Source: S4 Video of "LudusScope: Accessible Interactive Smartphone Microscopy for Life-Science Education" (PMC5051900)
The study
The authors build a low-cost, 3D-printed smartphone microscope with four directional LEDs run by a joystick, and write games and measuring apps for observing and light-stimulating living single-celled Euglena gracilis.

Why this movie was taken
It demonstrates a second game, modelled on Pac-Man. It is a recording of the phone screen. The large panel is the live bright-field view of Euglena (about 50–80 µm long, natural green, no fluorescent marker) in a closed microfluidic chamber 170 µm deep. The player taps a cell; the software tracks it and draws a Pac-Man and a maze with virtual objects over the image. These overlays are not biological. The player can only change the light direction. The view carries a speed readout (mm/sec) and a 0.1 mm scale bar; the small panel at right is probably the zoomed view of the tracked cell. A final "Euglena Trace" screen plots the recorded swimming path. Speed is real-time; a "Time" counter is printed without units. Many frames are repeats.

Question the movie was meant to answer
How does a selected cell swim relative to the maze path when the player changes the light direction?

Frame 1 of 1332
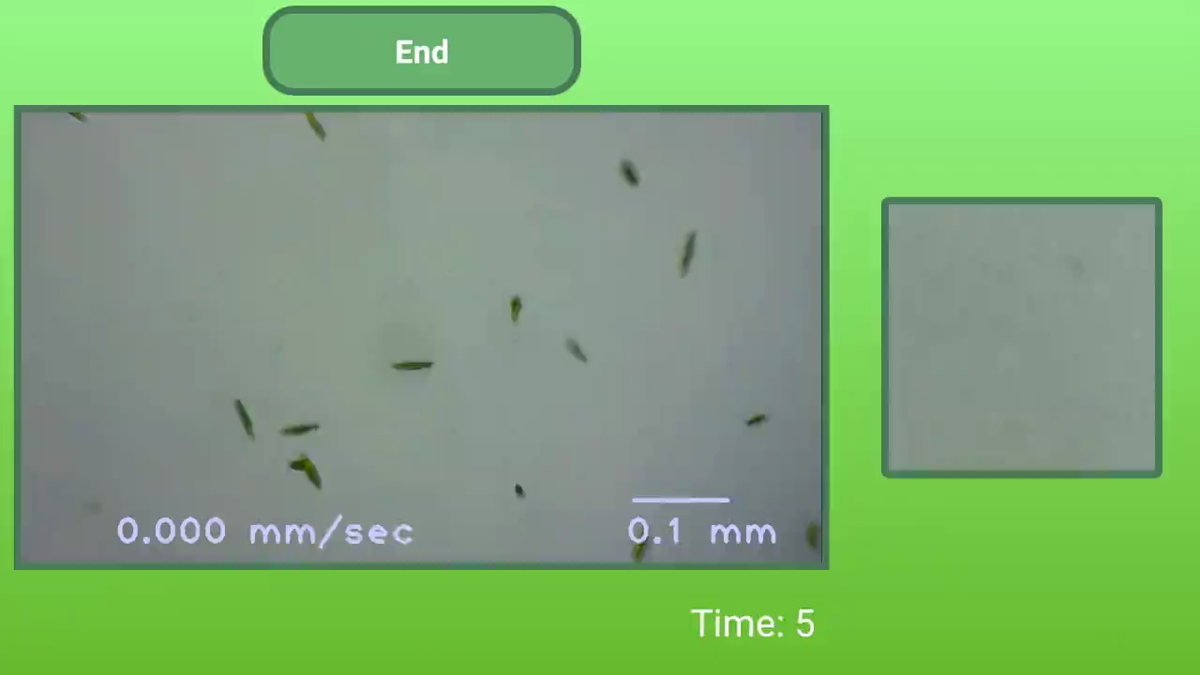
These are free-swimming *Euglena gracilis*, single cells whose chloroplasts make them visible in bright field without a label. From other work, each cell pulls itself forward with one emergent flagellum at its anterior end and rolls about its long axis as it swims. A photoreceptor at the flagellar base, which contains a light-activated adenylyl cyclase, is shaded by the nearby eyespot once per roll when light comes from the side. The resulting periodic signal, probably carried by cAMP, changes the flagellar beat and turns the cell, typically toward weak light and away from strong light. The game will probe this steering: the player moves the light, and the cell's own phototaxis must do the turning.

For now the population shows no shared heading. About a dozen cells lie along many different axes, as expected without a recent, effective directional cue, though one frame cannot show which way they swim. Most are slender spindles, so their pellicles are extended in the swimming shape; the shorter profiles are probably cells tilted toward the viewer or partly contracted. Fainter, blurred cells probably occupy other depths of the chamber. No cell is being tracked yet: the zoomed view is empty, so the 0.000 mm/sec readout does not mean the cells are still.

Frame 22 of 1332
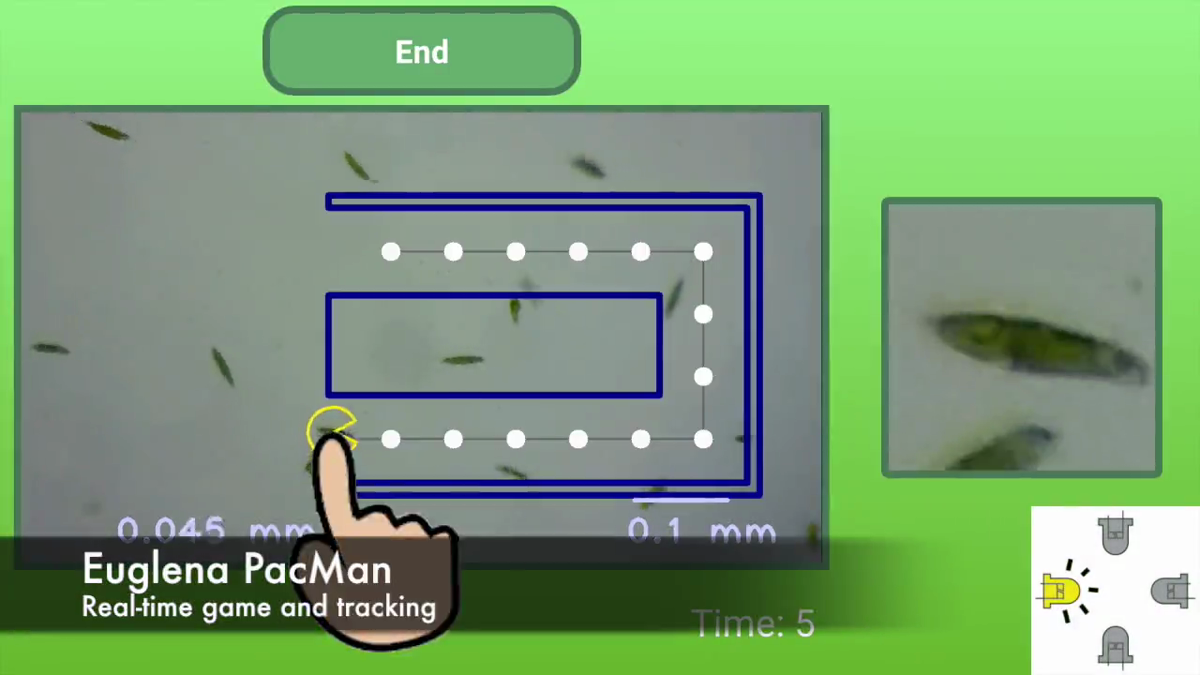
The cells are swimming, but they do not yet share a response to the light. With the left LED shown lit, the selected cell advances slowly away from it at about 0.045 mm/sec, and another cell inside the maze also heads that way. Others travel up, down or back toward the lamp. The selected cell already lay along the light axis, so its course does not show steering; probably too little time has passed for repeated rolls to turn the cells.

One cell first seen nearly end-on comes into profile and swings its long axis round within this interval, while a neighbour under the maze's inner wall stays in place, short and stubby. The swinging cell is reorienting, perhaps through a change in flagellar beat, but nothing ties this to the light.

Enlarged, the selected cell is an extended spindle packed with chloroplasts. Its leading end is paler, which may be the chloroplast-poor anterior around the flagellar reservoir; the flagellum and eyespot are not resolved.

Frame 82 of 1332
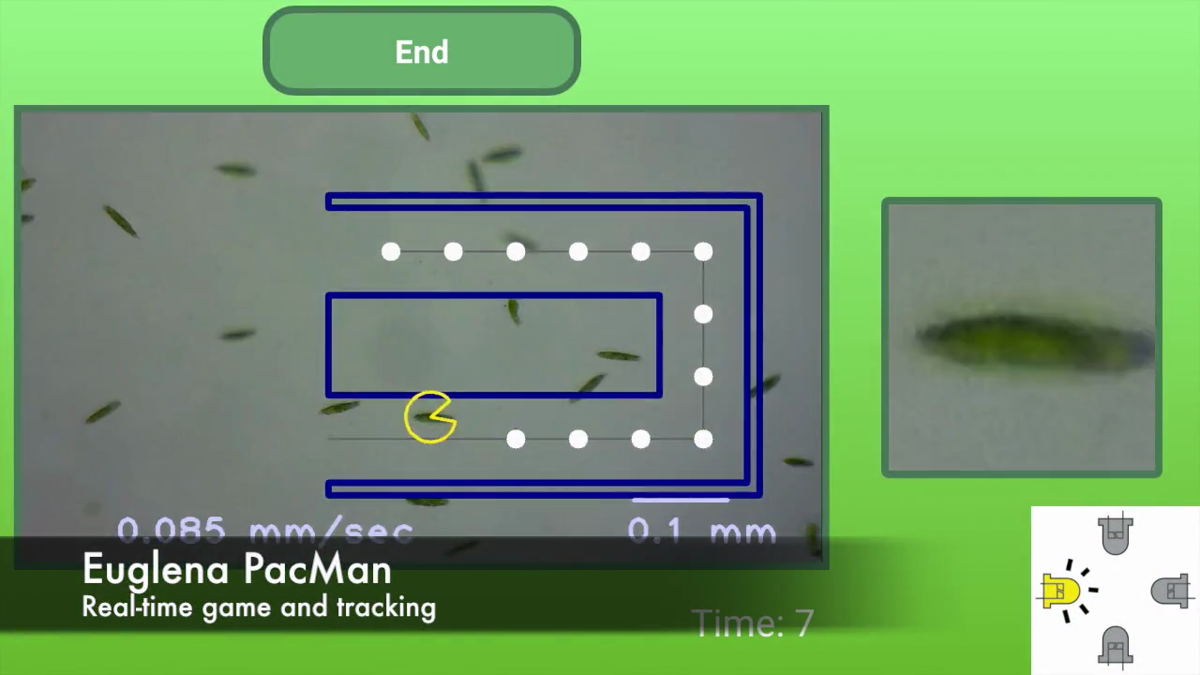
The selected cell stalls, and the tracker passes to another swimmer. As a second cell slides alongside, the selected cell shortens until it is nearly end-on, swings round to lie across the light and is left behind. By about 1.5 s the marker follows only the second cell, so the readout of about 0.03–0.05 mm/sec during the encounter mixes two swimmers.

Once clear, the newly tracked cell swings from an oblique heading almost into line with the light, away from the lit left LED, and reaches about 0.09 mm/sec. This fits negative phototaxis, with small corrections accumulating over successive rolls, but release from contact or the wobble of helical swimming could also explain it. Overlap in a chamber this deep does not prove the cells touched.

The cell first selected lags behind, passing from profile to nearly end-on and back, so it is tumbling rather than cruising. The population is still mixed: several cells move away from the lamp, including one in the inner box, but at least two head obliquely toward it. The stubby cell has stayed put and may be attached.

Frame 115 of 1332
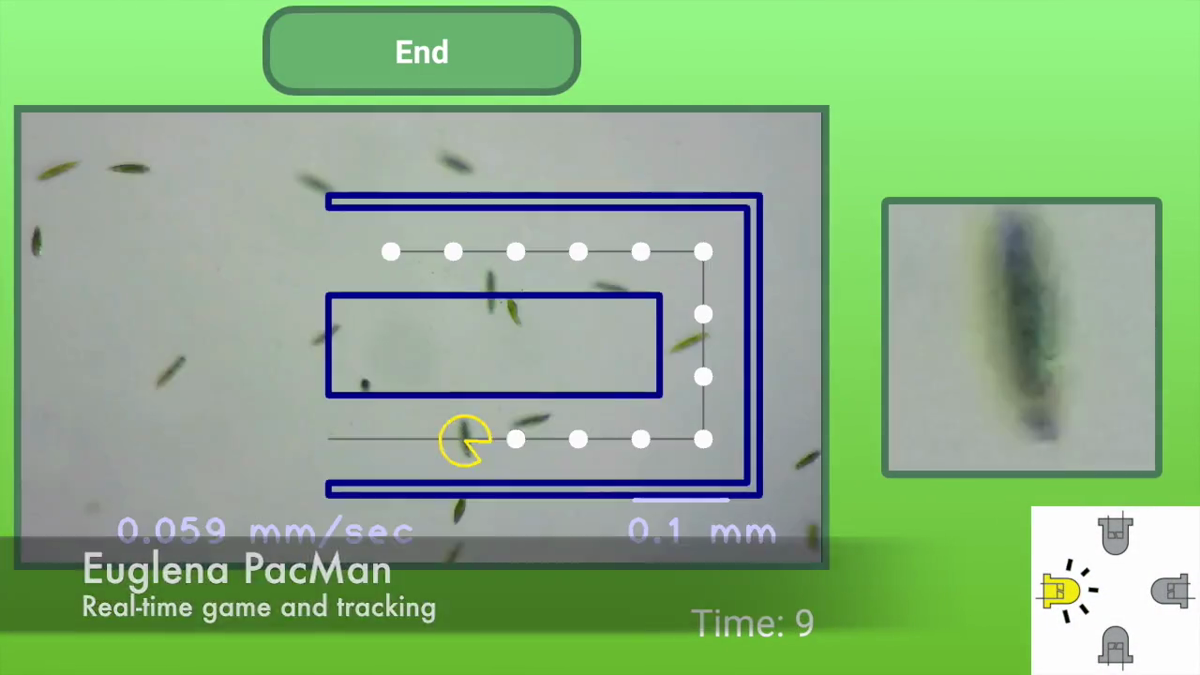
The tracked cell breaks off its run away from the left LED and turns across the light just after a change in brightness. The whole field brightens and then dims within about 0.3 s while the LED icon stays the same, so the lamp may have been switched or moved, although camera exposure could also have changed. About 0.2 s later the cell almost stops advancing as its profile shortens and blurs, so it is probably pitching out of the focal plane. It comes back into profile nearly perpendicular to its old course and starts moving sideways. The readout falls steadily from 0.085 to 0.059 mm/sec, probably smoothing over a sharper slowdown.

A turn this abrupt suggests a change in flagellar beat, as in a photophobic turn to a light step or a spontaneous reorientation, or one wide swing of a helical path, rather than gradual phototactic steering. It weakens the earlier reading that this cell was settling into negative phototaxis.

The trailing cell, the one first selected, also swings across the light and ends nearly end-on, and one below the maze swings widely, so several cells reorient within about half a second. The stubby cell stays put, supporting attachment. The population still shares no heading.

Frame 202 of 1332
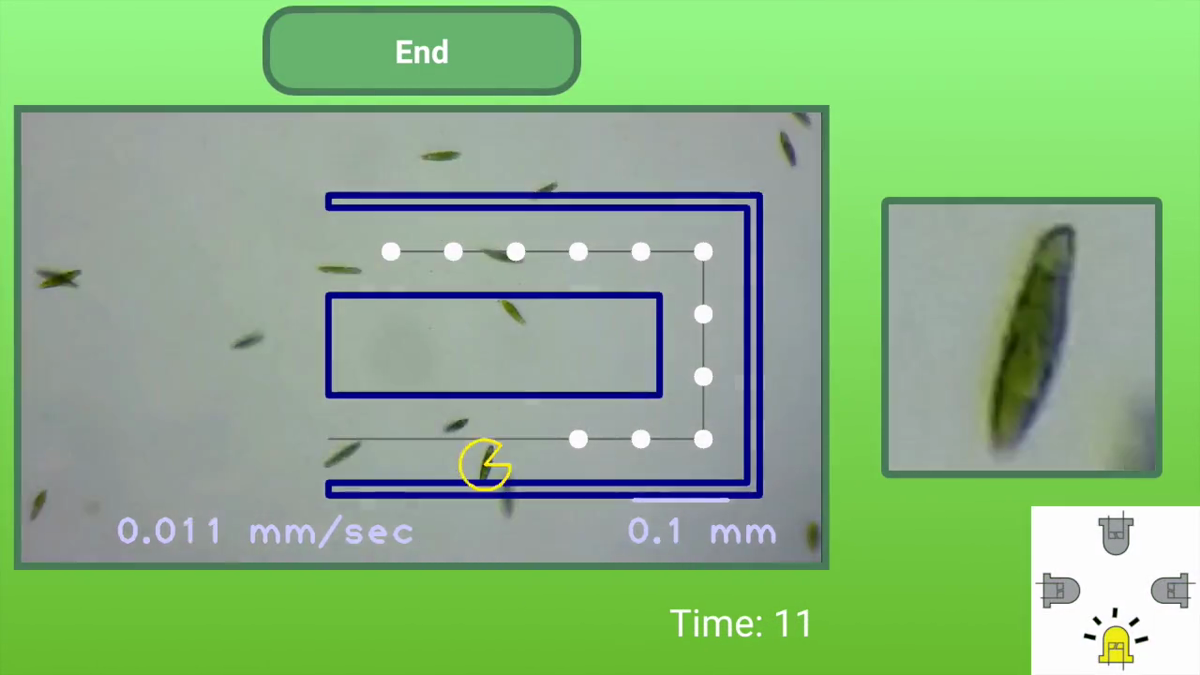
The tracked cell turns round twice, and both turns follow sudden brightening of the field. The first comes with the left LED still shown lit: right after the field brightens, the cell shortens and flips its paler end toward the inner box, creeps a little that way, then swings on round within about 0.6 s and swims across the light toward the lower wall, the readout climbing to about 0.08 mm/sec. The field brightens again about 0.3 s before the second turn. As the bottom LED replaces the left one in the icon, the cell's profile shortens and its paler end swings within about 0.2 s from pointing at the new lamp to pointing away. The cell moves slightly back that way, and the readout falls to 0.011 mm/sec.

A sudden light onset can trigger a photophobic turn in *Euglena*, with the flagellar beat swinging the cell round while it barely advances. That fits both turns, and the second also fits the start of negative phototaxis. Two coincidences do not exclude spontaneous turning, a camera exposure change could cause the brightening, and nearby cells leave a tracker swap possible.

The paler end leads in both directions, supporting the anterior assignment. The stubby cell stays in place, and the other cells still share no heading, so no population-wide response is visible yet.

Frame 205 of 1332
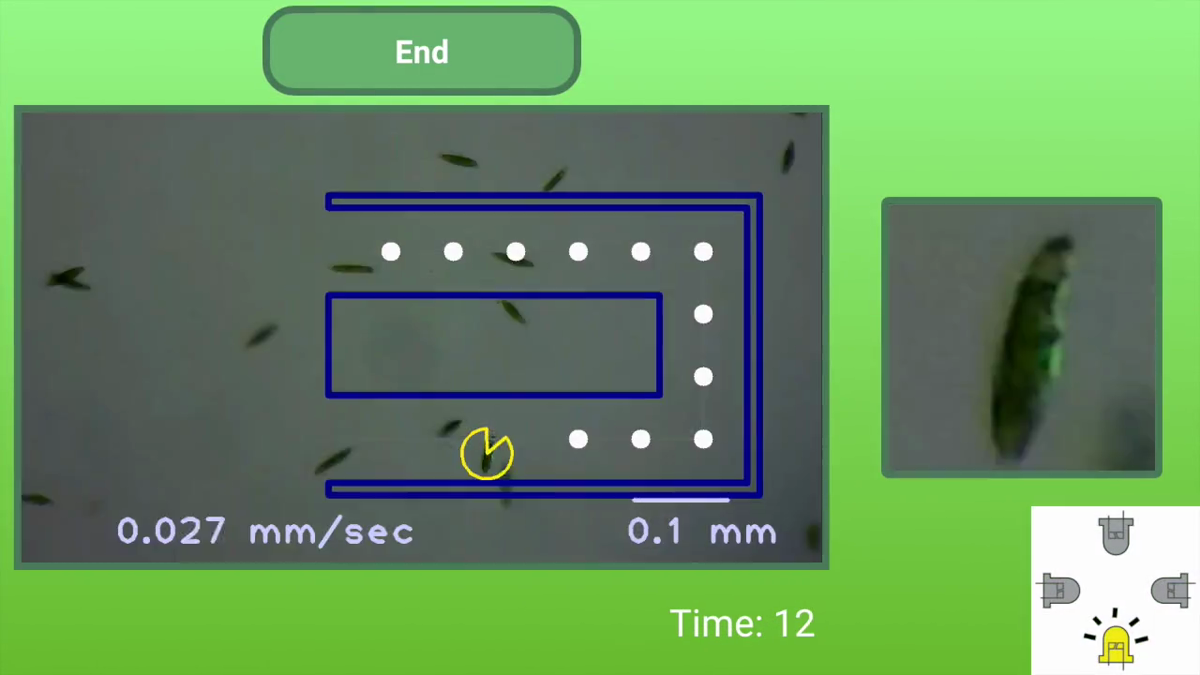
The tracked cell starts forward again, moving away from the bottom LED. Its paler end leads, it advances about 10 µm, and the readout recovers from 0.011 to 0.027 mm/sec. The flagellum is probably pulling the cell forward again after its turn, in a direction that fits negative phototaxis, though this run is too short to show steering.

The whole field darkens while the LED icon stays unchanged, so the view may be lagging behind the command or the camera may be adjusting exposure. The field had already brightened before the turn, so the icon, the brightening and this dimming give three different times for the switch, and the turn cannot be pinned to one of them.

A sudden drop in light can also trigger a photophobic turn in *Euglena*, but no population-wide turn appears. One cell near the lower left edge swings through a large angle, while others keep gliding on different headings, including one obliquely toward the lit LED. The cell in the inner box barely moves.

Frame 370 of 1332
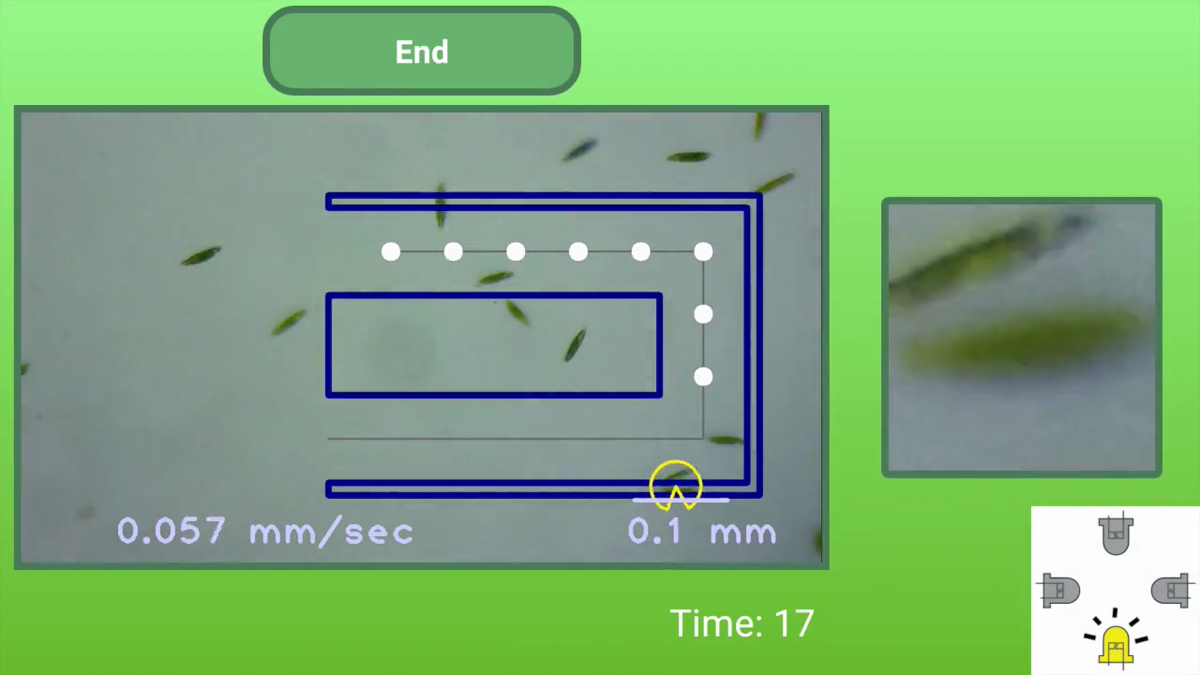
The tracked cell now gives the clearest sign yet of light steering, and it turns in steps. It swims away from the bottom LED with its paler end leading, bending off that axis. After the top LED is shown lit, it first wavers about an oblique course slightly toward that lamp. It then makes two turns of roughly 40–50° and 35–40°, each within about half a second and about 0.9 s apart, with a straight run between them, and ends swimming mostly away from the lamp. It stays extended and never stops (readout 0.07–0.09 mm/sec, about 0.06 by its displacement), unlike the earlier near-stationary turns. The spacing matches one correction per body roll, since *Euglena* rolls at about 1 Hz and switches briefly to a turning flagellar beat when its photoreceptor sees strong light (PMC11588070). That fits negative phototaxis, although two turns by one cell could also be chance.

When the bottom LED returns, the cell, already blurred, swims on toward it for about a second, then swings broadside and slows to 0.057 mm/sec. This may begin another turn away, but a second cell now lies alongside, so contact or a tracker swap remains possible.

Another cell, outside the maze's open end, crosses the light axis on a nearly steady course through both switches, so responses differ between cells. The one at the inner wall stays put, supporting attachment.

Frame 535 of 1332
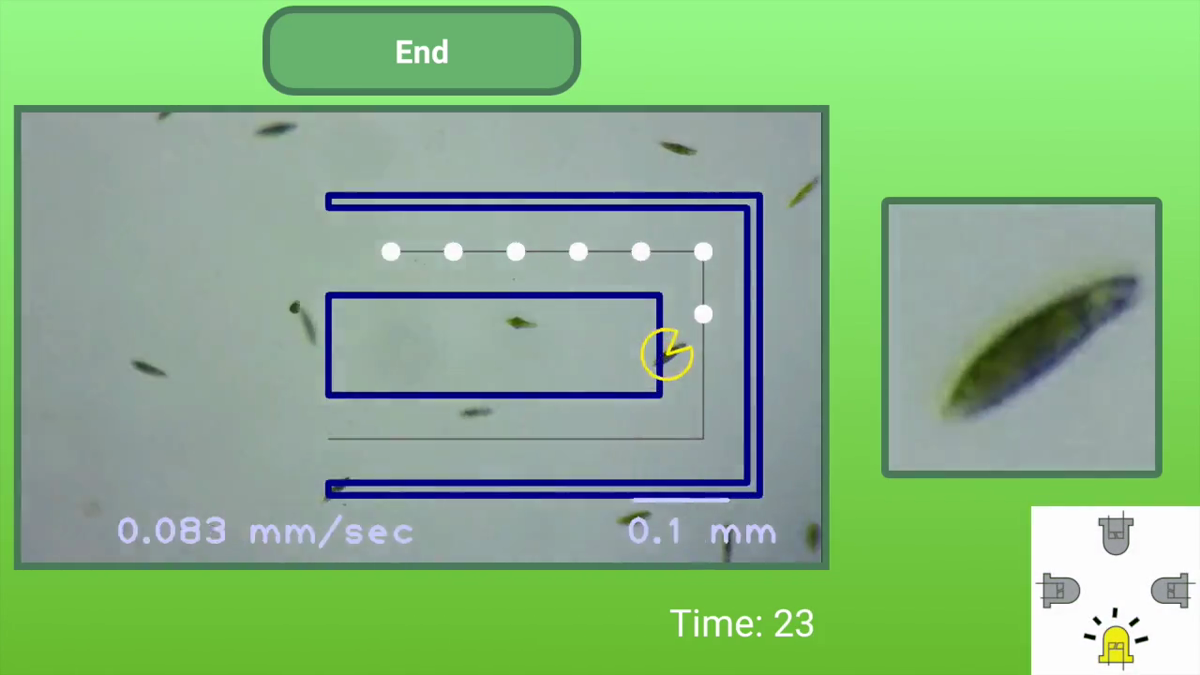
The tracked cell nearly stops, then swims two straight legs joined by a sharp corner and ends heading obliquely away from the left LED. After the left LED replaces the bottom one, the cell swings crosswise out of focus at 0.004 mm/sec, then sets off *toward* the lamp. This pause resembles a photophobic turn, but the cell beside it leaves a tracker swap possible.

It soon turns about 50° and holds an oblique course, still partly toward the lamp, for about 1.5 s at a readout of 0.06–0.07 mm/sec. It then swings through about 80° in half a second, shortening briefly, onto a course obliquely away. Each corner takes less than one roll at the roughly 1 Hz known for *Euglena* (PMC11588070), so a brief switch of flagellar beat explains it better than many small corrections. The second corner fits negative phototaxis, but the field flickers around it, so a response to a light step is also possible. When the bottom LED returns, the cell already points obliquely away from it and reaches 0.083 mm/sec.

Two cells nearer the left lamp bend more gradually from crosswise courses away from it, the first hint of a shared response. In sharper focus, the tracked cell's clear leading tip strengthens the anterior assignment. The attached cell changes outline without travelling far, so it is pivoting or contracting.

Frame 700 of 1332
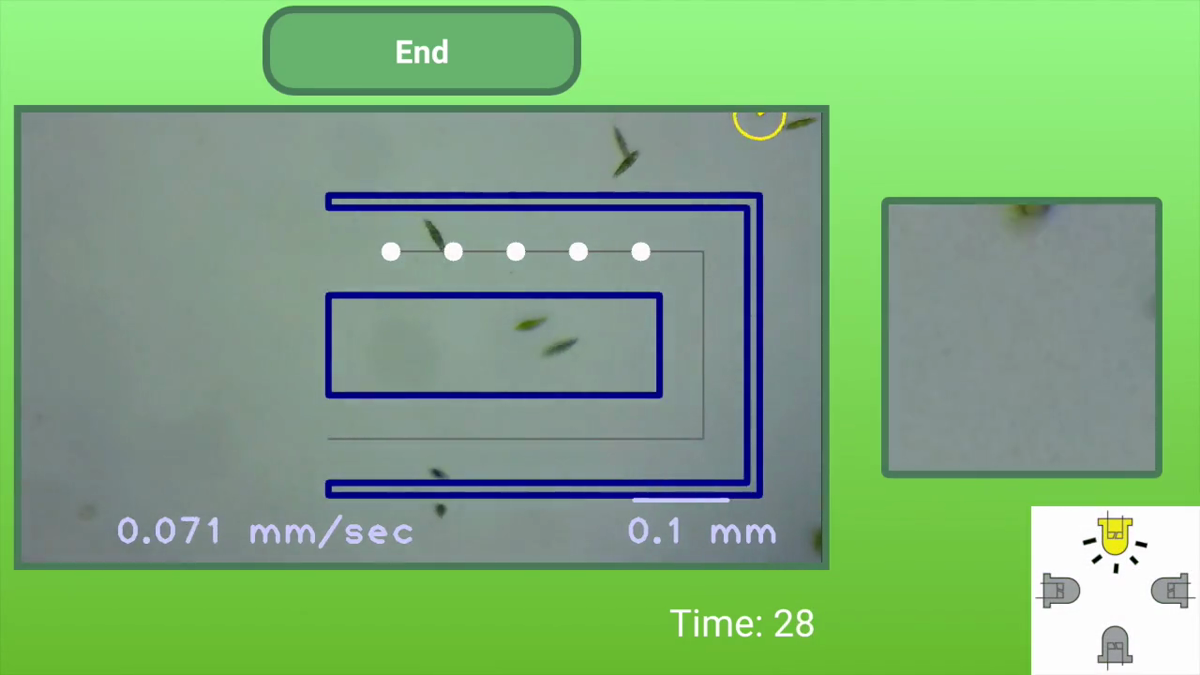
The tracked cell keeps swimming but never turns clearly away from the right LED. Still under bottom light, it runs obliquely away at about 0.086 mm/sec. As the right LED comes on, its profile shortens and steepens and the readout dips to about 0.06, so the cell is probably pitching or rolling along a helical path. It then swims nearly straight across the new light, drifts slightly away from it as the readout reaches 0.113, and bends back toward the lamp side. The small drift could be weak negative phototaxis, but the return fits helical wandering better. Another cell passes close to it, so the tracker could have slipped.

It leaves the view heading toward the newly lit top LED, too soon to show a response.

A neighbour crosses the maze on a nearly straight course, obliquely toward the right lamp, while the passing cell heads obliquely away; both keep their earlier courses. This weakens the hint of a shared response. The anchored cell only pivots.

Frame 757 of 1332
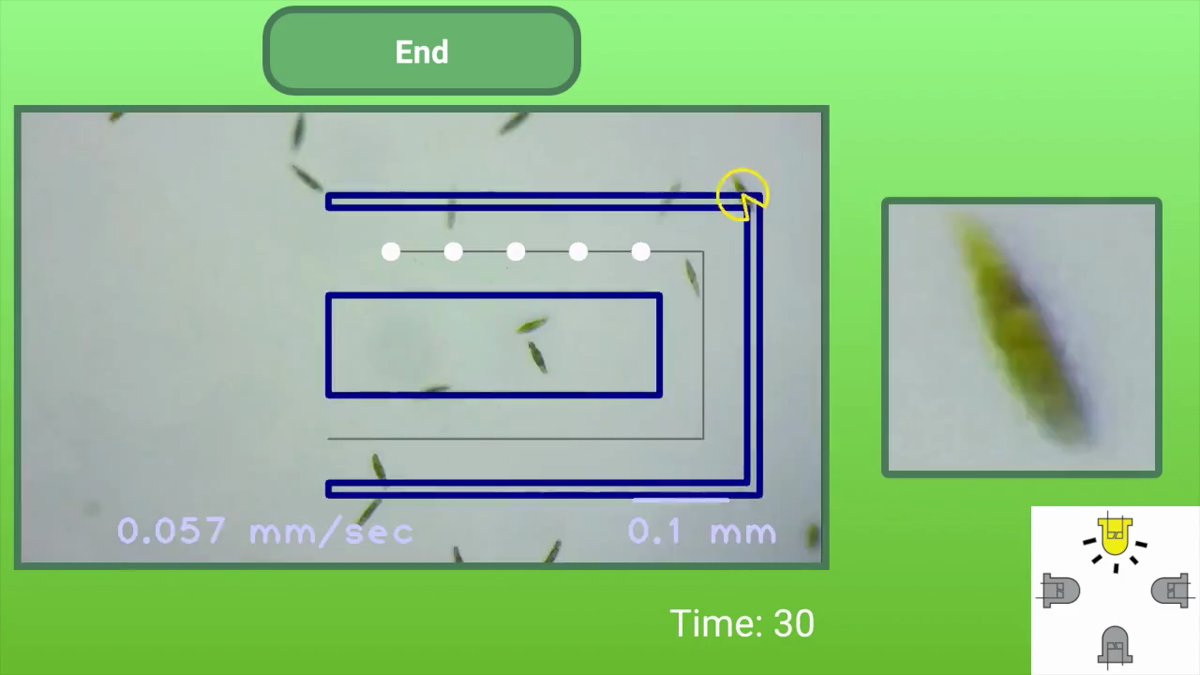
The run of the previously tracked cell ends here: it leaves the view and the tracker passes to other cells, so the fall to 0.022 mm/sec and recovery do not describe one swimmer. The marker first follows a blurred neighbour crossing the field, then a sharp cell entering from the side of the lit top LED. This new cell swims away from the lamp with its blunt, paler end leading and its pointed tail behind, again supporting the anterior assignment. It fits negative phototaxis, but its heading rotates somewhat off the light axis, perhaps from helical swimming.

The cell crossing the maze shows what helical swimming looks like. It heads obliquely away from the lamp, and its axis tips from shallow to steep and back to shallow in about 0.9 s, close to one body roll, before steepening again. Its course swings with its axis, so its steep phases are part of the helix and not evidence of steering. Several others enter from the lamp side, but cells entering there must be heading away, so they do not prove a shared response. At least two from the opposite edge swim obliquely toward the lamp. The attached cell stays put as the crossing swimmer passes over it.

